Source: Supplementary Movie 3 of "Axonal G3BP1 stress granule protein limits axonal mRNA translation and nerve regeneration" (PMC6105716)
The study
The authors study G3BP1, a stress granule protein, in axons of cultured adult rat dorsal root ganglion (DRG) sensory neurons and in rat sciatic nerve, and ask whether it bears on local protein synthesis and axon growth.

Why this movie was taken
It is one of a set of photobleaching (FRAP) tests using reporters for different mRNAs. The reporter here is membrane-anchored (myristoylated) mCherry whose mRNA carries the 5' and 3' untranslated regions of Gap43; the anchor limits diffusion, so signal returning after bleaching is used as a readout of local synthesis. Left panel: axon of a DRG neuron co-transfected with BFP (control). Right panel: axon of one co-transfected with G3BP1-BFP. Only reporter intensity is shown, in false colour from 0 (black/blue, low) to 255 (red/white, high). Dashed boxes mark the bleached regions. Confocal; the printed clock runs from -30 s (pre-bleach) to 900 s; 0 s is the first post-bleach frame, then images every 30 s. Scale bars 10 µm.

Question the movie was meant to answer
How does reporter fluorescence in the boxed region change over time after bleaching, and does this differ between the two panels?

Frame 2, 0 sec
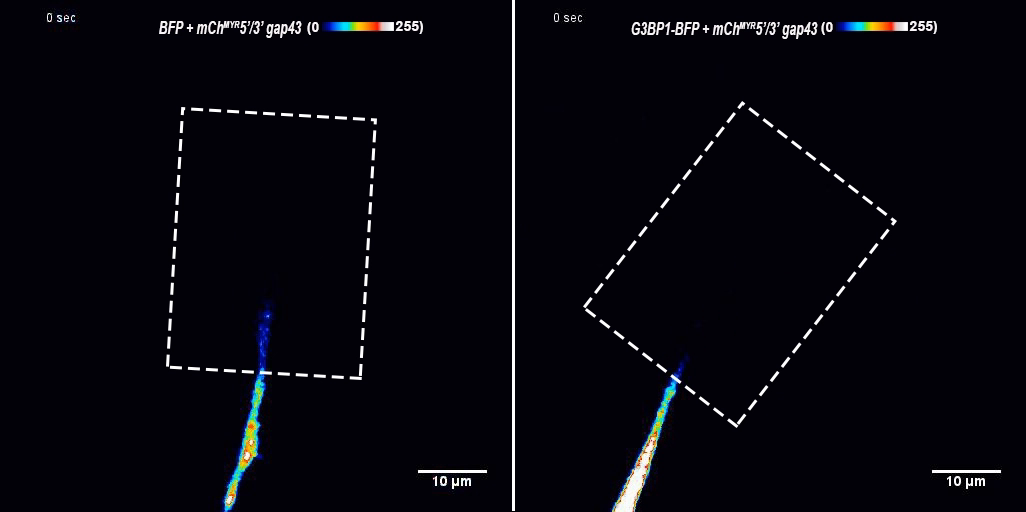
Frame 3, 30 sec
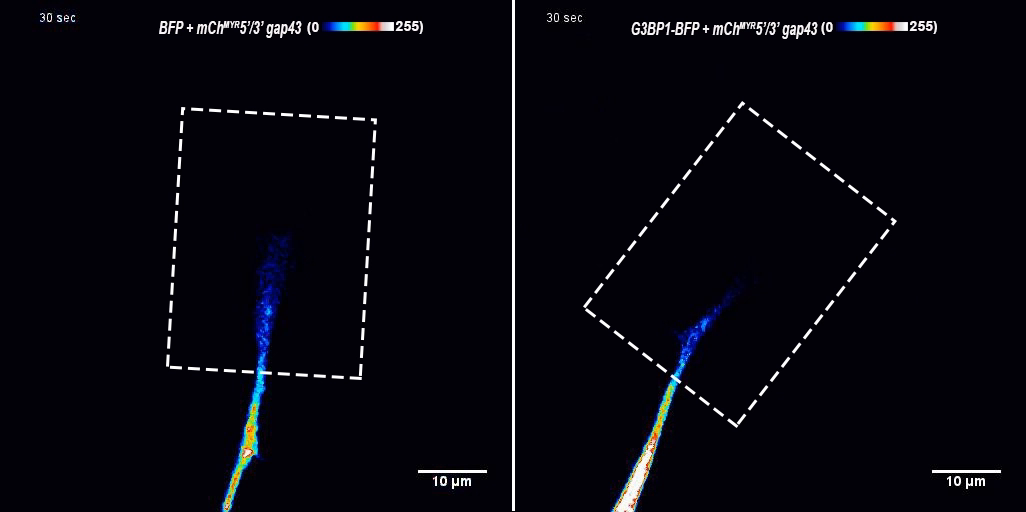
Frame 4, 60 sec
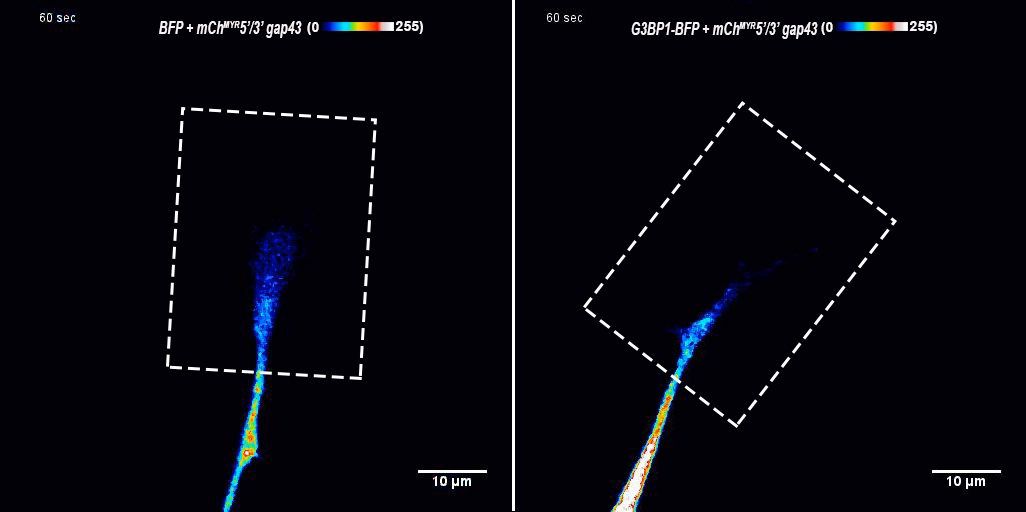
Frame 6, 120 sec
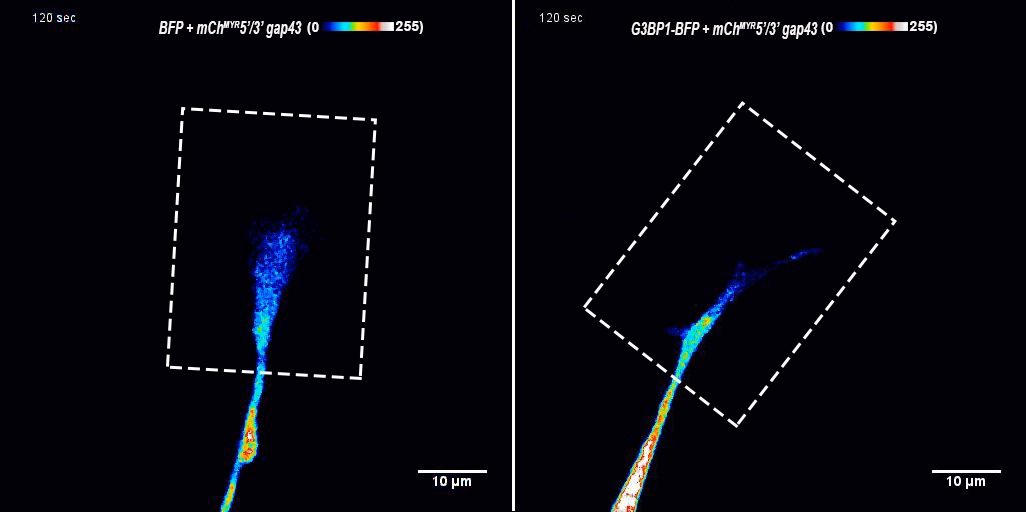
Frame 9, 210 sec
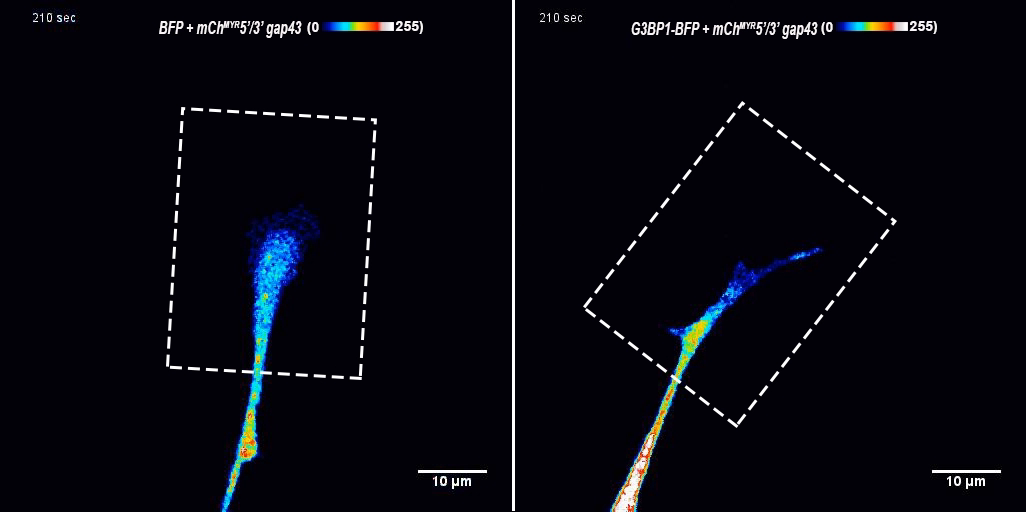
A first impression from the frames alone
The lamella lags behind the centre it touches, suggesting two reporter pools or a barrier between them. Seen: before bleaching the lamella is dim but clearly filled. By 900 s the centre has regained most of its signal (earlier notes: about 70-85%), yet the adjoining margin has regained under half and the border between them stays sharp. Thickness explains why a lamella is dimmer, but not why it regains a smaller share of its own start. Inference: if all the reporter were in one freely diffusing plasma membrane, at the 1.5-3 µm²/s estimated in the summary, a few µm of lamella should equilibrate with the centre in well under a minute. Instead, much of the central signal may sit on internal vesicles or tubules that the lamella cannot draw on, or the two domains may exchange slowly, for example because of actin-based corralling or retrograde flow. Either would mean that whole-box recovery mixes surface exchange with internal membrane traffic. A nonlinear display or background offset could exaggerate the lag at low signal.

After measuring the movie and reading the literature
Growth-cone edge refills less, but core retracts
In the one growth cone that shows it clearly, the thin edge regains about half of its glow after bleaching while the still-thick core regains about four fifths, but the core also pulls back and shrinks during filming, so this movie cannot show whether a barrier or a hidden second pool is involved.

The tests that would decide this, a volume marker, a surface dye and a bleach of the margin alone, cannot be run on these files. What follows rests on one growth cone with one pre-bleach frame.

A growth cone has a thick core and a thin, fan-like margin. The first reader saw the core regain most of its reporter signal after bleaching while the touching margin regained under half, and proposed a barrier or a hidden pool on internal membranes.

The lag is there. The margin reaches 0.52 of its start by 720-900 s; core pixels that stayed bright reach 0.80. The margin is slower, 368 s against 218 s. Margin that was never near the core reaches 0.47, against 0.62 for the whole cone, and it is already behind at 210-270 s.

The comparison across the border is less secure. The upper core, next to the leading margin, regained 0.50, no more than that margin's 0.55. The border is not fixed: the core's front withdraws about 2 µm, and in the rows it crosses the core-to-flank ratio goes from 3.0 before bleaching, to 3.5-3.8 early on, to 1.2 at the end. Outlined afresh in each period, the core keeps only 0.65-0.70 of its area at all eight settings tried. So the 0.80 describes the part of the core that remained, probably made brighter by compaction. I first took the margin's larger summed recovery as evidence against a starved margin; that is weaker than it looked, because the margin also gains the vacated area.

Distance matters too, since signal returns from the shaft. A simple diffusion model along the axis reproduces some of the tip delay but predicts 0.64 at the tip where 0.52 is seen, and misses the upper and lower core in opposite directions. Retraction can account for the second misfit, not clearly for the first. Some lag remains unexplained.

The pattern appears in one of five other panels; in four, dim regions recover more than bright ones. None has a comparable margin, so this narrows the claim to one cell rather than refuting it. In one panel, with another reporter, signal returns as spots.

The paper plots only whole-box recovery, in Fig. 3g and Fig. 6c. A reviewer asked about supply from the shaft. Searches found no report of this comparison. I judge distance plus a retracting core the likeliest cause, about 60%. Two pools or slow exchange remain possible and untested.

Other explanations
1. Internal-membrane pool in the centre (about 17%). For: lamella never near the centre 0.47 vs still-bright centre 0.80; in 1 panel (impβ1 right, a different reporter) signal returns as puncta. Against: main left refills smoothly; 4 of 5 other panels go the other way, though without a comparable lamella. A retracting organelle-rich core could give the same shape change, so this rival is not cleanly separated from the best explanation.

2. Slow exchange at the border (about 13%). For: slower lamella time constant, tip below the diffusion model, early deficit. Against: the border itself moves and leaves centre/flank 1.2 in the rows it vacates; within distal rows at 90-270 s flanks trail their own centre by only about 14-21% (3.0 vs 3.5-3.8).

3. Display offset, focus, or thinning of the lamella itself as the main cause (about 10%). For: no raw data; offset 10 brings the whole-centre gap from 0.52 vs 0.64 to 0.61 vs 0.67. Against: 0.61 vs 0.81 remains for the still-bright centre; the outline is nearly constant (top y 201-203 from 120 s).

4. More local synthesis in the centre: not testable here; inhibitors are plotted only for whole boxes.

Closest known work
Nearest opened: PMC6105716 (source). Same data, whole-box recovery, with shaft diffusion or transport raised by a reviewer. Left as new: only the spatial split within the box, in one cell.

PMC13440112 (opened at matching passages): FRAP of myristoylated Dendra with the Gap43 3'UTR in hippocampal growth cones. Same assay logic; no centre/periphery comparison in the passages read.

PMC6497228 (opened at matching passages): model in which axonal actin rings confine inner-leaflet proteins lengthwise. Relevant to a barrier, but for the shaft skeleton.

PMC3705140 (opened at matching passages): growth-cone collapse in NG108-15 cells. Reorganisation over minutes, but starting with loss of the lamellipodium, which stays here.

PMC3337222 (not opened, abstract opening only): vesicles add membrane preferentially at the growth cone.

Searches in checks returned no paper with this exact comparison; openly licensed titles and abstracts only.

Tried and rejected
Rectangular regions gave lamella top 0.64 and upper centre 0.53; they included empty background and moving edges and were replaced by outline-based masks. A first colour inversion had a misplaced bar edge, corrected in a check. My earlier argument that the lamella's larger summed recovery (0.74 vs 0.57) rules out a starved margin was dropped: a check shows the lamella class grows by taking in the vacated zone, and the early sums do not favour it. The diffusion grid was coarse and no D is claimed as measured. Frame 13 (floating particle) was interpolated or left out of row sums in checks. Supplementary Movie 4 was not opened (G3BP1-mCh granules, not this assay).

